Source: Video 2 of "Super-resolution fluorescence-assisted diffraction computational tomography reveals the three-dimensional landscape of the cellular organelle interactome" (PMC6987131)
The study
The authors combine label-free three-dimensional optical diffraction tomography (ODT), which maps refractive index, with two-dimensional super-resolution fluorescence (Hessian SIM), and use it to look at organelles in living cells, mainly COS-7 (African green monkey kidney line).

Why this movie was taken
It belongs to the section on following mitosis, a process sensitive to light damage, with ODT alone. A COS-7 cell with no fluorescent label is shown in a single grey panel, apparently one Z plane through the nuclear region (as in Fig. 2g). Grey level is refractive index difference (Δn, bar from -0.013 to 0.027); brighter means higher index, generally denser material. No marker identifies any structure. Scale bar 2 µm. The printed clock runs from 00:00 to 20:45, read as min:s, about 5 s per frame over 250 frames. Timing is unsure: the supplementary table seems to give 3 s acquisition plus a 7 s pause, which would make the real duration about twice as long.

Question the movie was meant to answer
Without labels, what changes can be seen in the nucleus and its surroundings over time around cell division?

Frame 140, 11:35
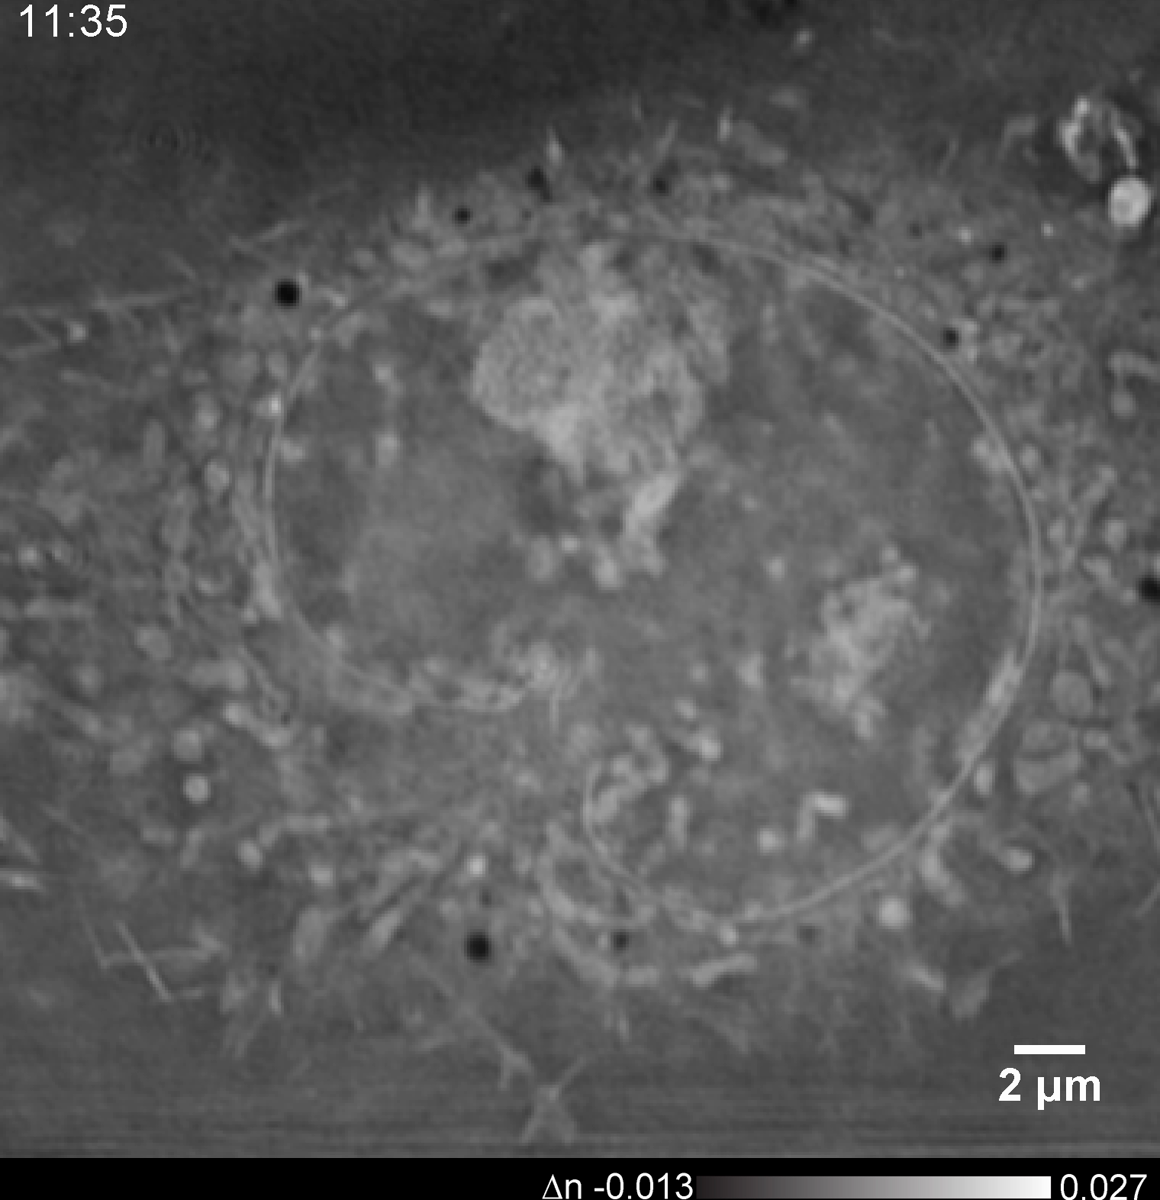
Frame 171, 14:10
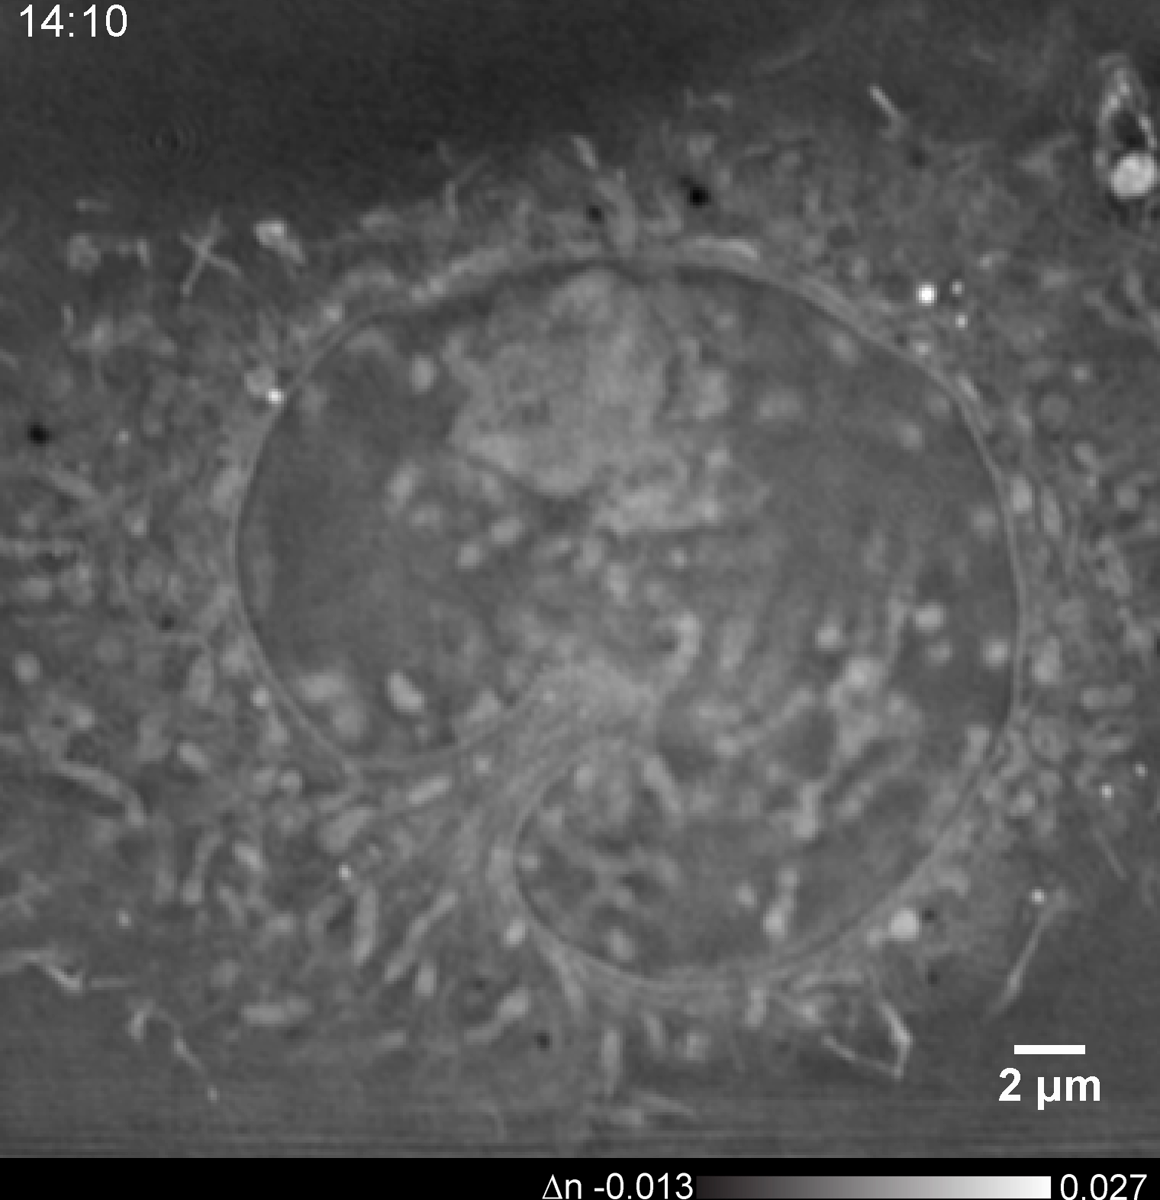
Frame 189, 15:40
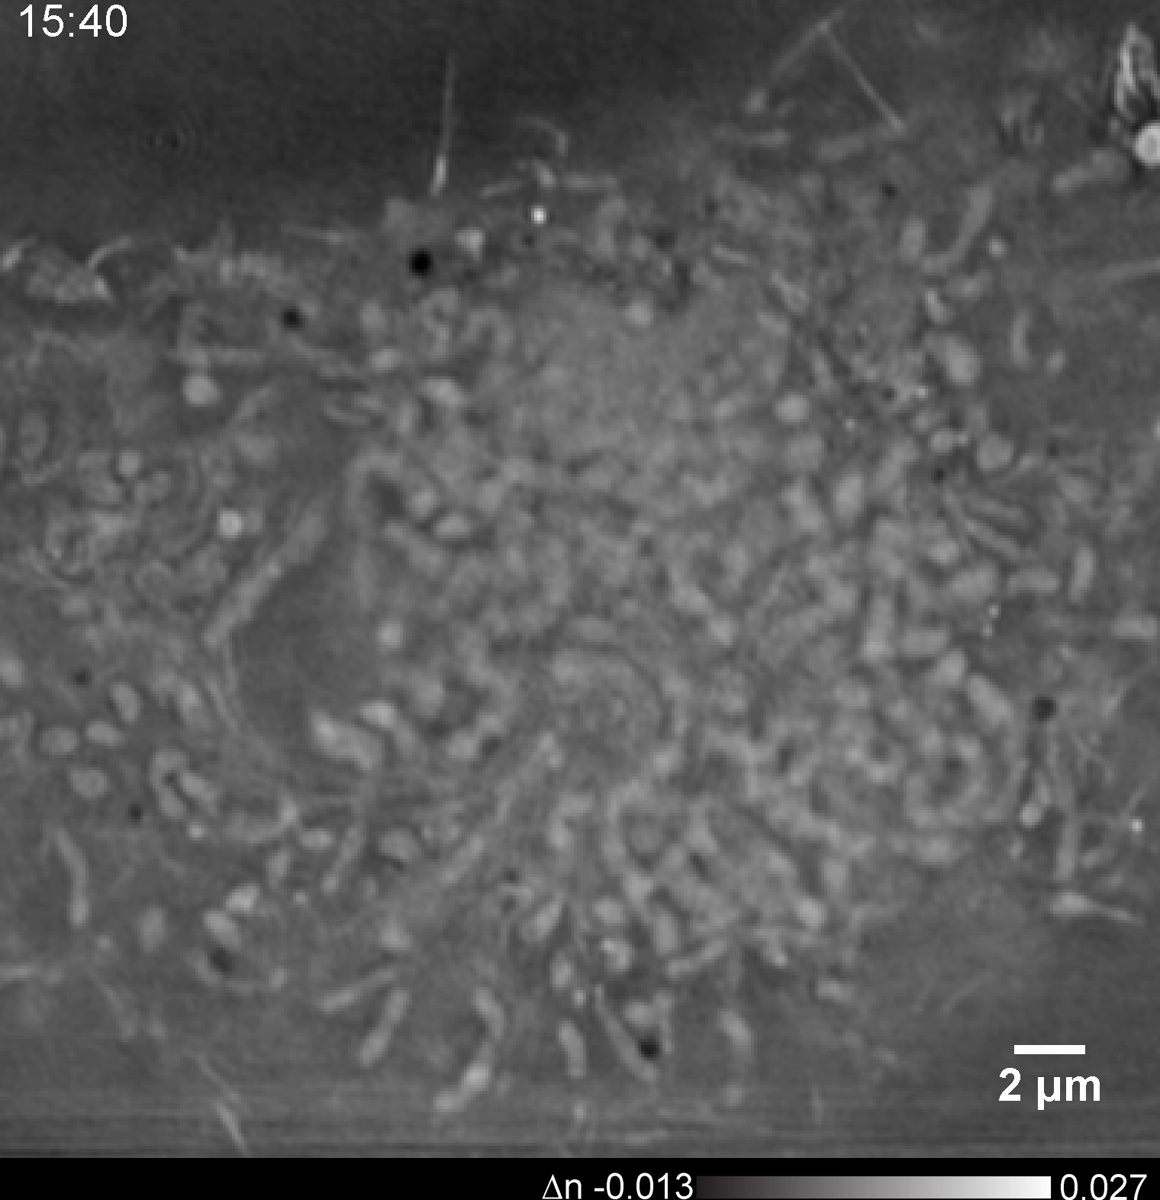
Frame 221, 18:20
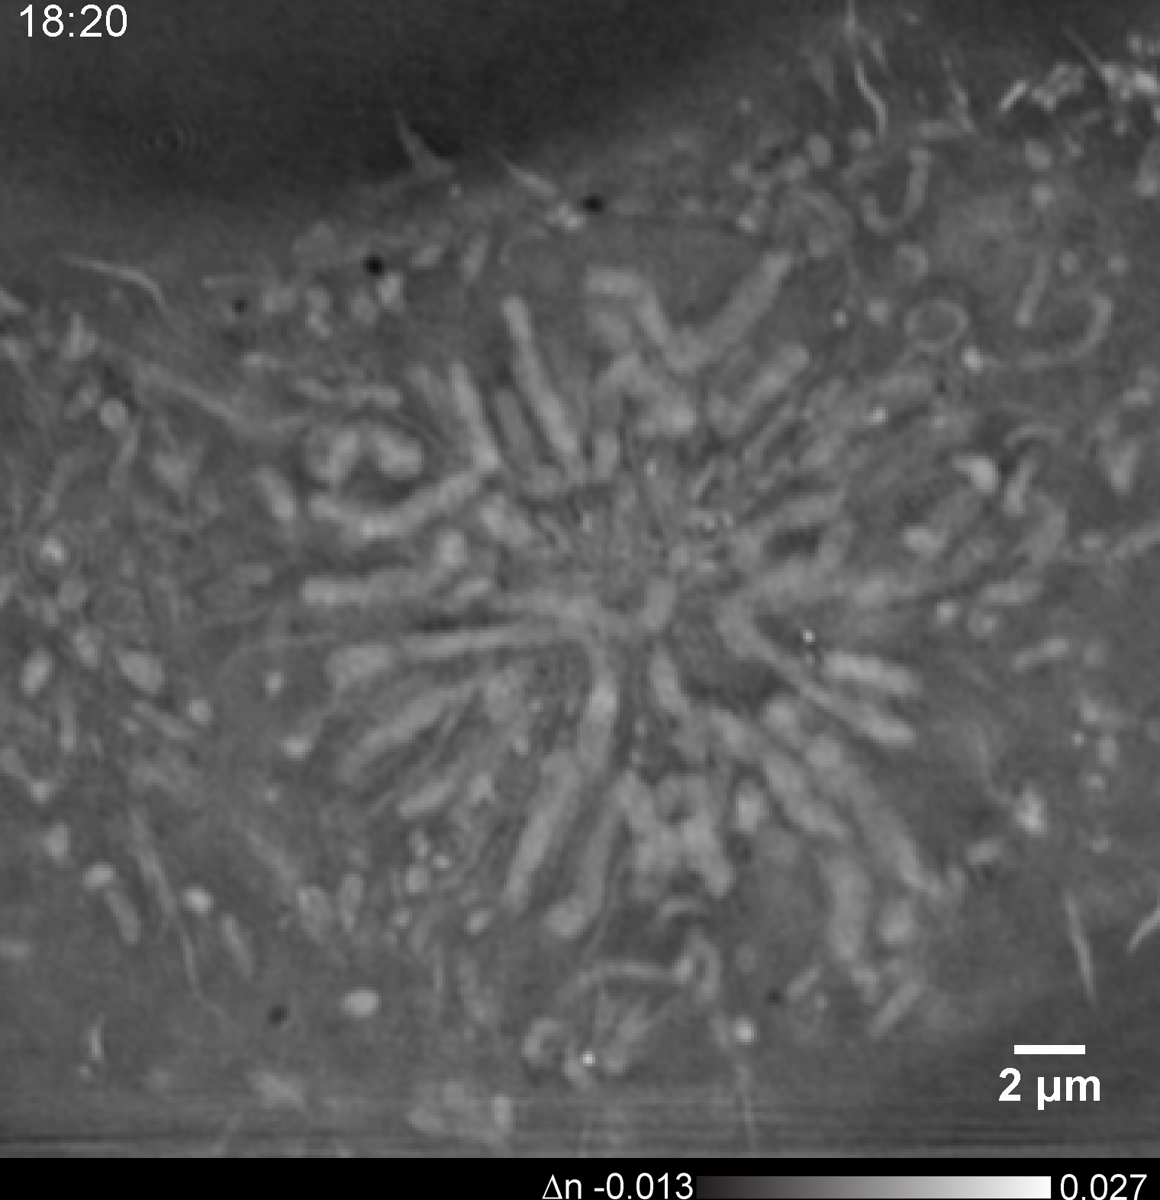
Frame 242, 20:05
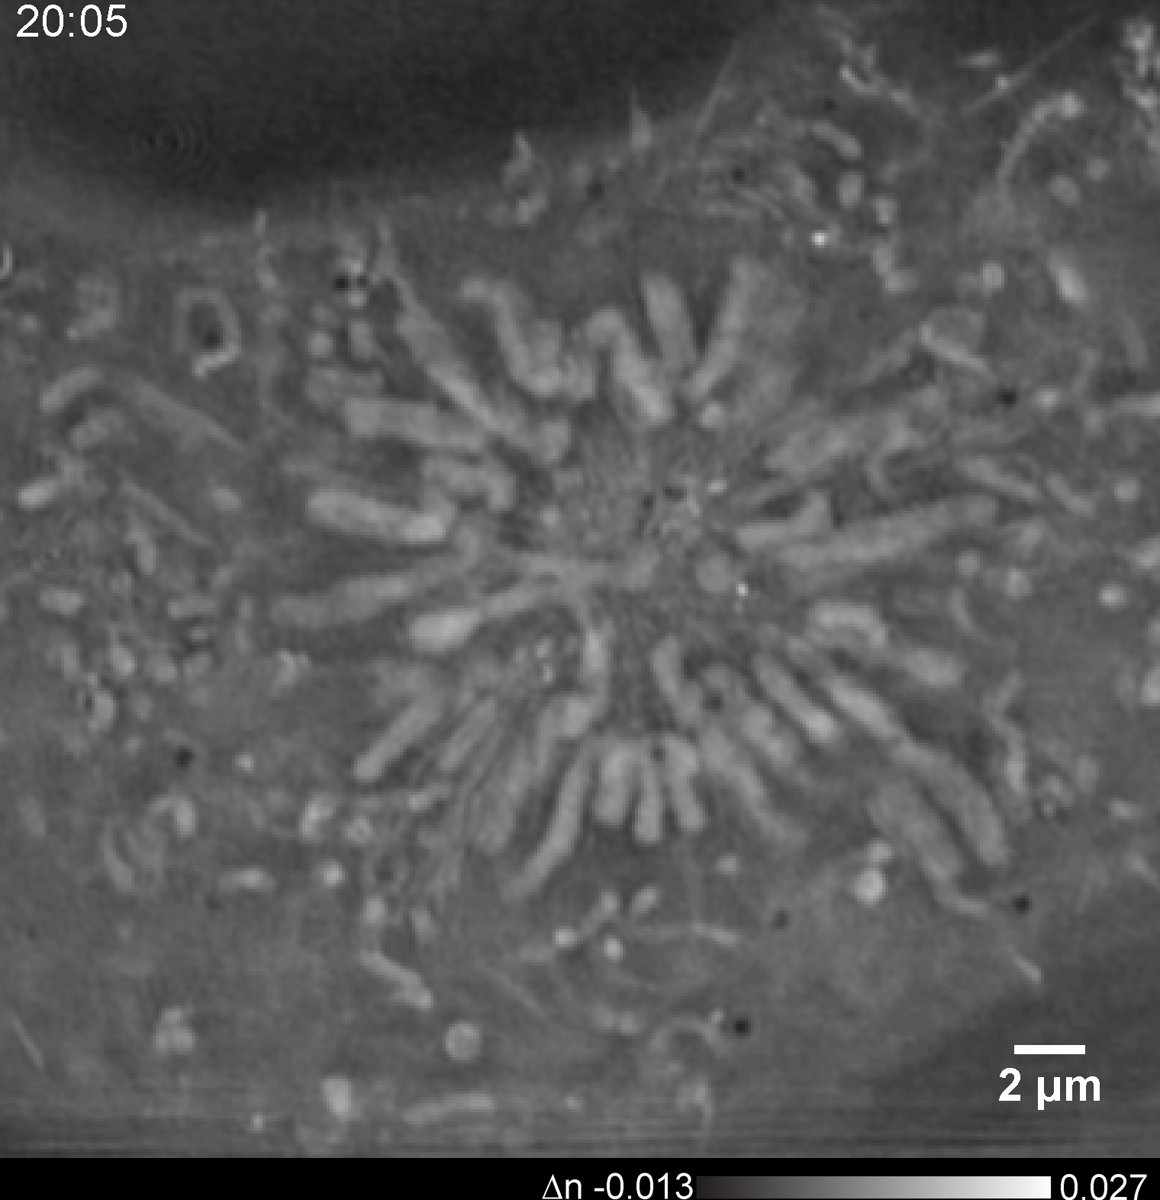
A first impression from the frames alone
Nucleoplasm stays unmixed in a sharp low-index pocket long after the envelope has opened. Seen: the right envelope opens at about 14:35 and the right side fills in, but the left pocket stays darker than the cytoplasm at 14:45, 15:20 and 15:40, bounded by the old envelope on one side and by chromosomes on the other. It is filled only by about 16:05, roughly 90 printed seconds (perhaps twice that in real time). Established: small soluble proteins cross a nucleus in seconds; ribosomes, ER and organelles move much more slowly. Inference: the index deficit is mainly missing ribosomes and membranes, and the chromosome mass may act as a sieve. The movie would then be a label-free measurement of how dry mass mixes after envelope breakdown.

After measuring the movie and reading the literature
A low-density pocket outlasts first nuclear opening
In one dividing cell, after the nucleus broke open on one side, a patch of nuclear fluid on the other side stayed slightly less dense than most of the cytoplasm for about three minutes; whether leftover envelope or slow mixing kept it so is untested.

What could not be shown comes first. The reading that the pocket is held by leftover envelope needs the index beside each envelope segment to rise when that segment vanishes. This is clean in only 1 of 4 left segments. One is confounded by a chromosome arm, and the other two show no matching rise. A version with chromosome pixels masked was not run, and no other opened movie covers envelope breakdown (0 of 3).

The observation itself stands, in one cell and one plane. A COS-7 nucleus opens first on the right, away from its invagination. On the left, between the surviving envelope and the chromosomes, a darker pocket is visible from rupture at frame 176 until about 193. Its deficit is about 1e-3 in index, no larger than the spread between cytosol boxes but coherent and sharply edged. Labels in Fig. 2g match the frames at 10 s each, so the pocket lasts about 180 s, not 90 s. The low index was there before rupture, and nucleoplasm less dense than cytoplasm is known from other ODT work.

The pocket is not one mixing volume. Its upper half steps from -0.63 to 0.60 (units 1e-3) between frames 184 and 185, while the lower half stays at -0.84. The upper and mid envelope arcs disappear in kymographs at about the same time. The edge between the halves follows a chromosome arm that had lain along the envelope and swings inward. Rough fits give a width of a few tenths of a micrometre. These points favour a physical barrier.

Other points do not. The lower half is not flat: it does not rise for 90 s after rupture, but then climbs gradually from -0.84 to 0.02 over frames 185-193, beginning before its nearest arc is lost, as slow mixing would give. Later, chromosomes moving left at about 0.03-0.04 um/s enter the site and raise the index themselves. Gaps elsewhere reach equally low values, so absolute index is a weak guide.

I therefore put piecewise envelope loss at about 0.5 and slow mixing at 0.25, with bulk movement and optics sharing the rest. That the arm carries a membrane flap is inference.

The source paper reports the rupture and its sequence; I found no mention of the pocket. The nearest opened paper, on starfish oocytes, already shows large particles excluded beside intact envelope during local rupture. What is left is a small label-free mammalian example. A Z stack, a membrane marker and tracers of two sizes would decide it.

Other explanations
1. Slow mixing of large components, with chromosomes as a sieve (the reader's view), about 0.25. For: nucleoplasm is known to be less dense; chromosomes lie between opening and pocket; the lower pocket rises gradually from -0.84 to 0.02 over frames 185-193, starting before its low-mid arc is lost. Against: no rise over frames 176-185; the boundary is a few tenths of a micrometre wide at 185-188, narrower than free mixing should give (inference from usual ribosome mobilities); one-frame filling of the upper half.
2. Bulk displacement by moving cytoplasm and chromosomes, about 0.15 as sole cause. For: central chromosomes move left about 0.03-0.04 um/s from 185, and the last index rise (195-197) is largely chromosomes entering the ROI. Against: the upper-half step occurs without a chromosome filling that ROI.
3. Optical effect (dark rims, poor axial resolution, focus or plane change as the cell rounds), about 0.1. For: the supplement admits poor axial resolution, and other gaps reach -1 later without being nucleoplasm. Against: the pocket is several um wide and keeps the old envelope as its edge.

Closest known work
Nearest opened: PMC7028370 (starfish oocyte). Partial permeabilisation keeps ribosomes compartmentalised, then local rupture spreads as a wave and large dextran enters where the envelope has broken while other regions are intact. Same: compartmentation persists beside intact envelope. Differs: oocyte, actin-driven, tracers and EM. Left as new: one label-free view, in one mammalian cell, of a low-index pocket lasting about 180 s, with mechanism untested.
PMC7732746 (opened): ODT shows nucleoplasm less dense than cytoplasm; explains a deficit; no breakdown in the passages read.
PMC6634967 (opened): envelope remnants with actomyosin persist around chromosomes and contract after breakdown in human cells; no mixing measurement in the passages read.
PMC5778756 (opened): permeabilisation mixes nucleoplasm and cytoplasm and lowers free tubulin; no local pocket in the passages read.
PMC6912651 (opened): ODT of mitotic chromosomes; no breakdown front in the passages read.
PMC9066052 (abstract only): endomembranes lie outside a membrane-free spindle zone.

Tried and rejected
Automatic thresholding of the pocket merged with dark cytosol and gave unstable areas; no area curve is claimed. Boundary fits are order-of-magnitude only for 185-188; 189-190 failed. No full diffusion fit was made because the boundary moves and chromosomes cross the ROI. Block tracking of cytoplasm often had low correlations and is not used. My earlier claims that the lower pocket was flat, that arc loss and filling match at the low-mid arc, and that the right pocket was lost with its own arc are withdrawn: the first is contradicted by a check, the second is confounded, the third was not measured. Searches did not return the classic mammalian tearing papers.

